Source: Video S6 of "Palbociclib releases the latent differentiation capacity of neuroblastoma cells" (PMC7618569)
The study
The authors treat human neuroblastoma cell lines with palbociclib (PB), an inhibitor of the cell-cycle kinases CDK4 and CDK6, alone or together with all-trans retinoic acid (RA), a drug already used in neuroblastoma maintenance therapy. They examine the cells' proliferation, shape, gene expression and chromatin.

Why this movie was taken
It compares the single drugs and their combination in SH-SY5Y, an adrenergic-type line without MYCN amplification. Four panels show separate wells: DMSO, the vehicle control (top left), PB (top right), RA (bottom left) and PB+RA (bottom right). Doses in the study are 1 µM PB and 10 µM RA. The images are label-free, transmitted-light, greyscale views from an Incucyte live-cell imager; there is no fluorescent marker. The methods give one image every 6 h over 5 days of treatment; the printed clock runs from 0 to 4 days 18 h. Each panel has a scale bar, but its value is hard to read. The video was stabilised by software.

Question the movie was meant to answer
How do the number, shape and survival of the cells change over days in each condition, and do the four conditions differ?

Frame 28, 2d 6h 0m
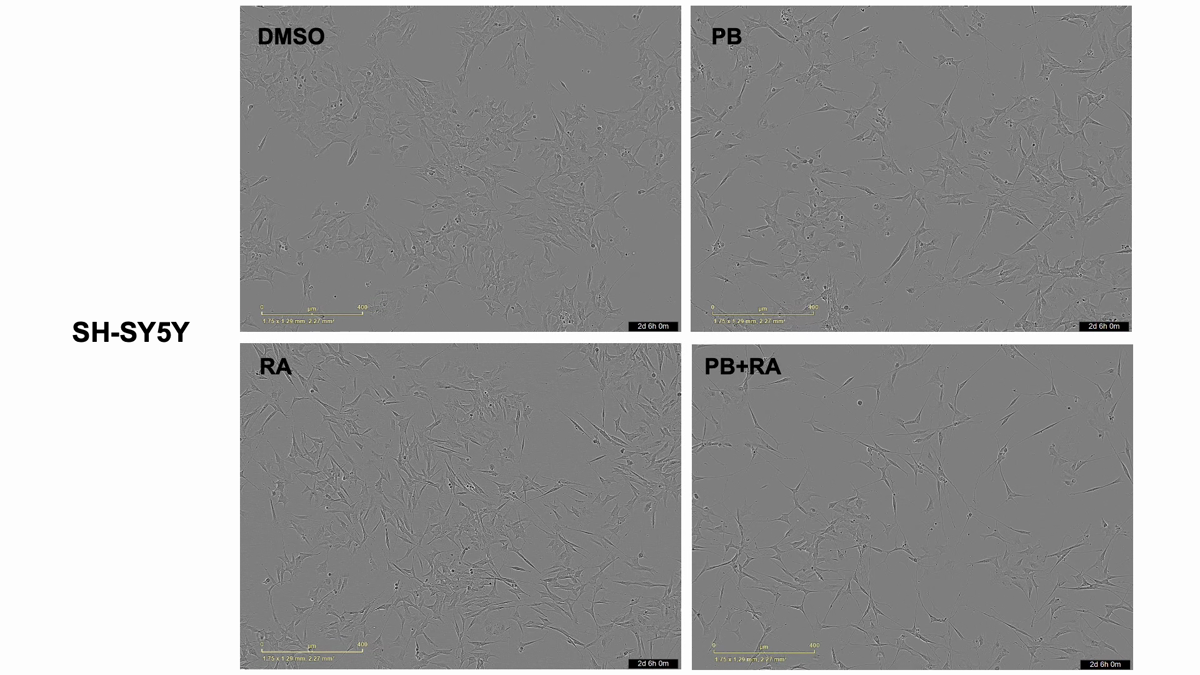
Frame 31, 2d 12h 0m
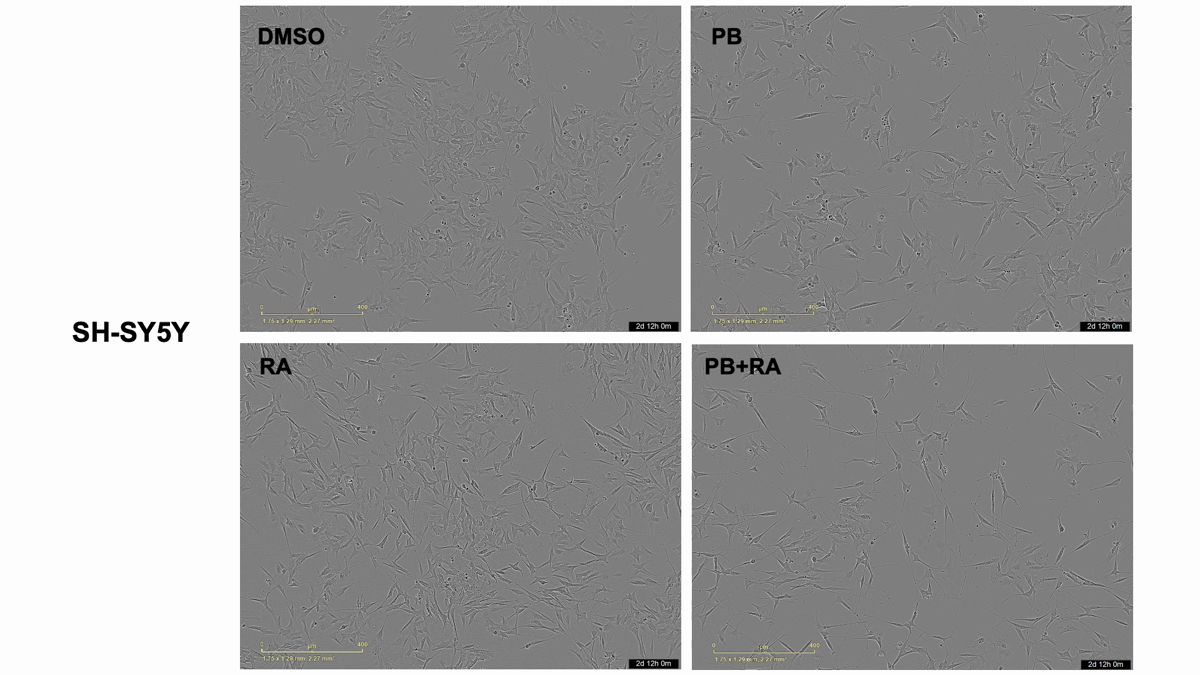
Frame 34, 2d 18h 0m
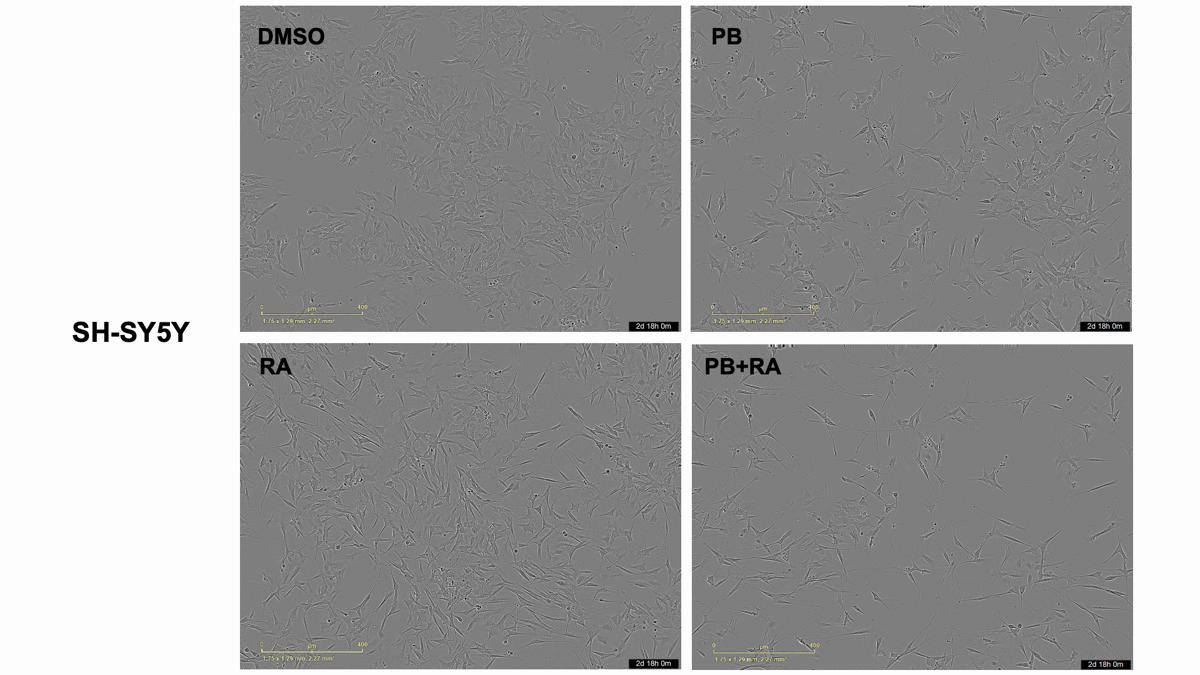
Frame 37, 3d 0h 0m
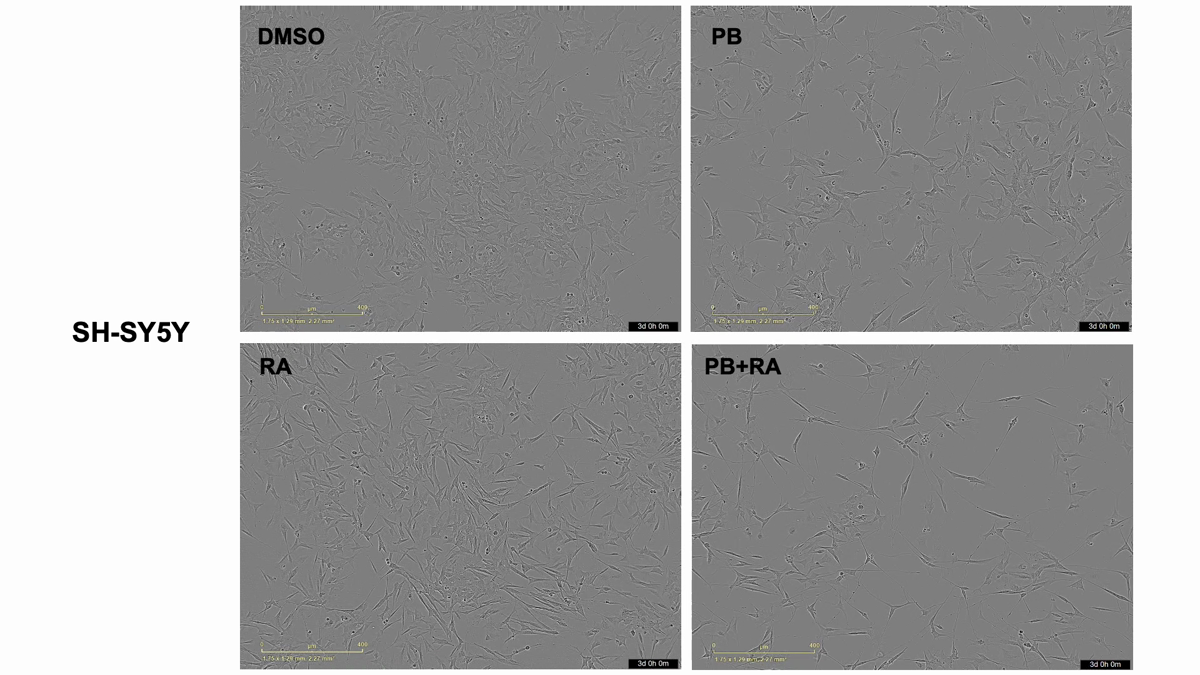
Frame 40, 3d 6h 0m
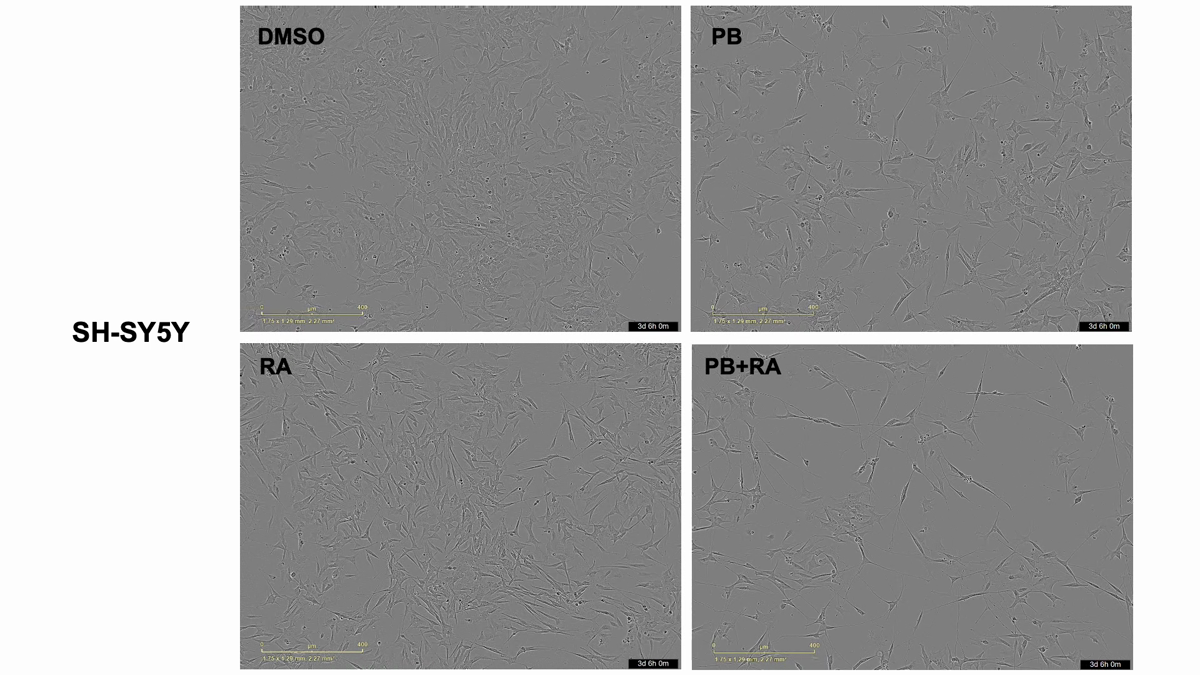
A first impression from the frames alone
Adding RA to palbociclib removes the slow late rise in cell cover seen with palbociclib alone. Seen: after about 2 days PB cells creep from roughly 38% to 55% cover, while PB+RA cells stay near 29% with far more free space. PB cells stay broad and several-cornered; many PB+RA cells are slender. Known: CDK4/6-inhibited cells can keep enlarging in G1, and some escape arrest. Inference: RA may prevent escape, prevent enlargement, redirect growth into thin processes, or balance new cells against losses. These are different mechanisms, and only some amount to a tighter cycle block. The different starting densities are a serious confounder.

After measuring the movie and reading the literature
Retinoic acid stops slow growth under palbociclib
Neuroblastoma cells given palbociclib alone keep slowly filling the dish after day 2 while cells also given retinoic acid stay level, which fits the source paper's own finding that far fewer cells copy their DNA under both drugs (about 28% with palbociclib, about 3% with both).

SH-SY5Y cells given palbociclib (PB) alone slow but do not stop. In Video S6 their cover goes from 44.2% at 54 h to 60.8% at 114 h, while cells given PB plus retinoic acid (RA) hold at about 34%. Late slopes are +6.7 and -0.9 points per day, and a contrast-normalised threshold keeps the difference. Fold change from the start is nearly equal (2.35 and 2.25), so the difference belongs to the later days.

What cannot be tested here comes first: no nuclear, S-phase or death marker, no tracking across 6 h, and one field per condition. The cause is inferred.

The contrast appears in 3 of 3 four-condition movies, each a different adherent line; PB alone rises late in 6 of 6 movies, least clearly in S3.

Starting density is unlikely to explain it. SH-SY5Y in PB in Video S3 starts at 16.9%, near the 15.3% of PB+RA, and reaches 48.2% against 34.3%. In IMR-32 the PB field starts sparser and ends fuller. Interior cover rises as edge cover does, which speaks against entry from outside.

The rise seems to be mostly cell number. A crude body count rises by 17-24% in PB, cover by 29%; in PB+RA both fall by 7-10%. Some enlargement under PB is possible, as in other cell types. Slender PB+RA cells are visible but unmeasured. Some cell loss in PB+RA is also possible: dark spots per body double there, though not beyond the PB level.

The paper supplies the main test. A day-4 EdU pulse in adherent SH-SY5Y labels about 28% of cells in PB and about 3% in PB+RA; Ki67 and E2F transcripts also fall further. The text says PB alone does not give complete arrest. The same paper also limits the claim: in SH-SY5Y spheroids, size, Ki67 and E2F transcripts do not differ significantly between PB and PB+RA, and spheroid size does not in the other two lines. I therefore claim nothing beyond adherent culture.

A later paper from the group shows the combination lowering confluency in SK-N-BE(2)C; an earlier one in BE(2)C, at higher dose, found no added effect.

My reading is residual cycling under PB, largely removed by RA: about 80% as main cause, with size, shape or loss as possible contributors. The reader listed suitable mechanisms; the paper favours one. Whether PB cells re-enter late or cycle slowly throughout stays open. The result is already in the source paper and of low interest.

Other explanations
1. Starting density as sole cause: about 7%. For: S6 starts at 25.8 v 15.3%. Against: S3 SH-SY5Y PB starts at 16.9% and reaches 48.2% at 114 h v 34.3% for PB+RA; in S5 PB starts lower (14.5 v 27.2%) and ends higher (38.9 v 21.6%). S3 may be a separate experiment.
2. G1 enlargement or spreading under PB, prevented by RA: sole cause about 6%, contributor about 30%. For: cover grows slightly more than the body proxy in PB (S6 x1.29 v x1.17-1.24; S4 x1.66 v x1.43-1.52); overgrowth known in other cell types (PMC10912267). Against: in S3 the two rise alike. Cell area not measured; the proxy may count parts of one large cell.
3. RA redirecting growth into thin processes, or clustering: contributor. For: slender cells; IMR-32 PB+RA clusters and adheres less, so S5 cover understates number. PB alone also extends neurites (Fig S1B).
4. Cell loss in PB+RA: contributor not excluded (about 25%), sole cause about 5%. For: in S6 PB+RA the body proxy falls 7-10%, and dark round spots rise 4 to 8 per field, 2.2 to 4.6 per 100 peaks. Against: PB shows similar or higher levels (S6 5.3, S3 9.0 per 100 peaks late). Spots are debris or vesicles, not proven death; no dye. The paper's 'negligible death' statement is for S4, not S6.
5. Migration into the field: unlikely; interior rises as edge does (50.0 to 63.9; 41.9 to 54.4). Not excluded cell by cell.
6. Focus, contrast, stabiliser: unlikely; normalised threshold PB 36.3 to 45.5, PB+RA 26.7 to 24.2. S3 has edge streaks; its interior still rises 35.4 to 44.4.
7. Drug depletion: medium replaced every 2-3 days; timing in movies unknown.
Items 2-4 may act together, so contributor figures overlap.

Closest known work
Nearest: PMC7618569 (opened; the source): same adherent line, doses and conclusion by EdU and transcripts. Left as new: only the cover time course itself.
PMC12553970 (opened by keyword): same group, SK-N-BE(2)C; Incucyte confluency and EdU show RA enhances the decrease by PB and two other CDK4/6 inhibitors. Same measure, other line.
PMC12676116 (opened by keyword): same three lines, 10 days; differentiation heterogeneity.
PMC6591221 (opened by keyword): BE(2)C; 5 uM CDK4/6 inhibitor plus ATRA did not further reduce proliferation; opposite result at higher dose.
PMC10912267 (opened by keyword): CDK4/6-inhibited cells keep growing in G1; no RA passage seen.
PMC4518532 (opened by keyword): palbociclib inhibits SH-SY5Y and IMR-32, G1 arrest; no RA passage found.
PMC10687137, PMC7576148 (abstract openings only): cell-cycle entry without CDK4/6 activity.

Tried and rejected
Frame 61 as endpoint: same clock as 58 but different picture. Fold change from time 0 as the test: 2.35 v 2.25, does not separate PB from PB+RA. Field-shift correlation: 0.02-0.04, unusable for drift or migration. Same-well check of S3 v S6 PB: correlation 0.018 without positive control; fields look different by eye. My earlier statement that dark debris is no more common in PB+RA was too strong: per body peak it doubles over time, though it does not exceed PB. Per-cell area not attempted at 4 um per pixel. A check failed on formatting and was rerun as a check.

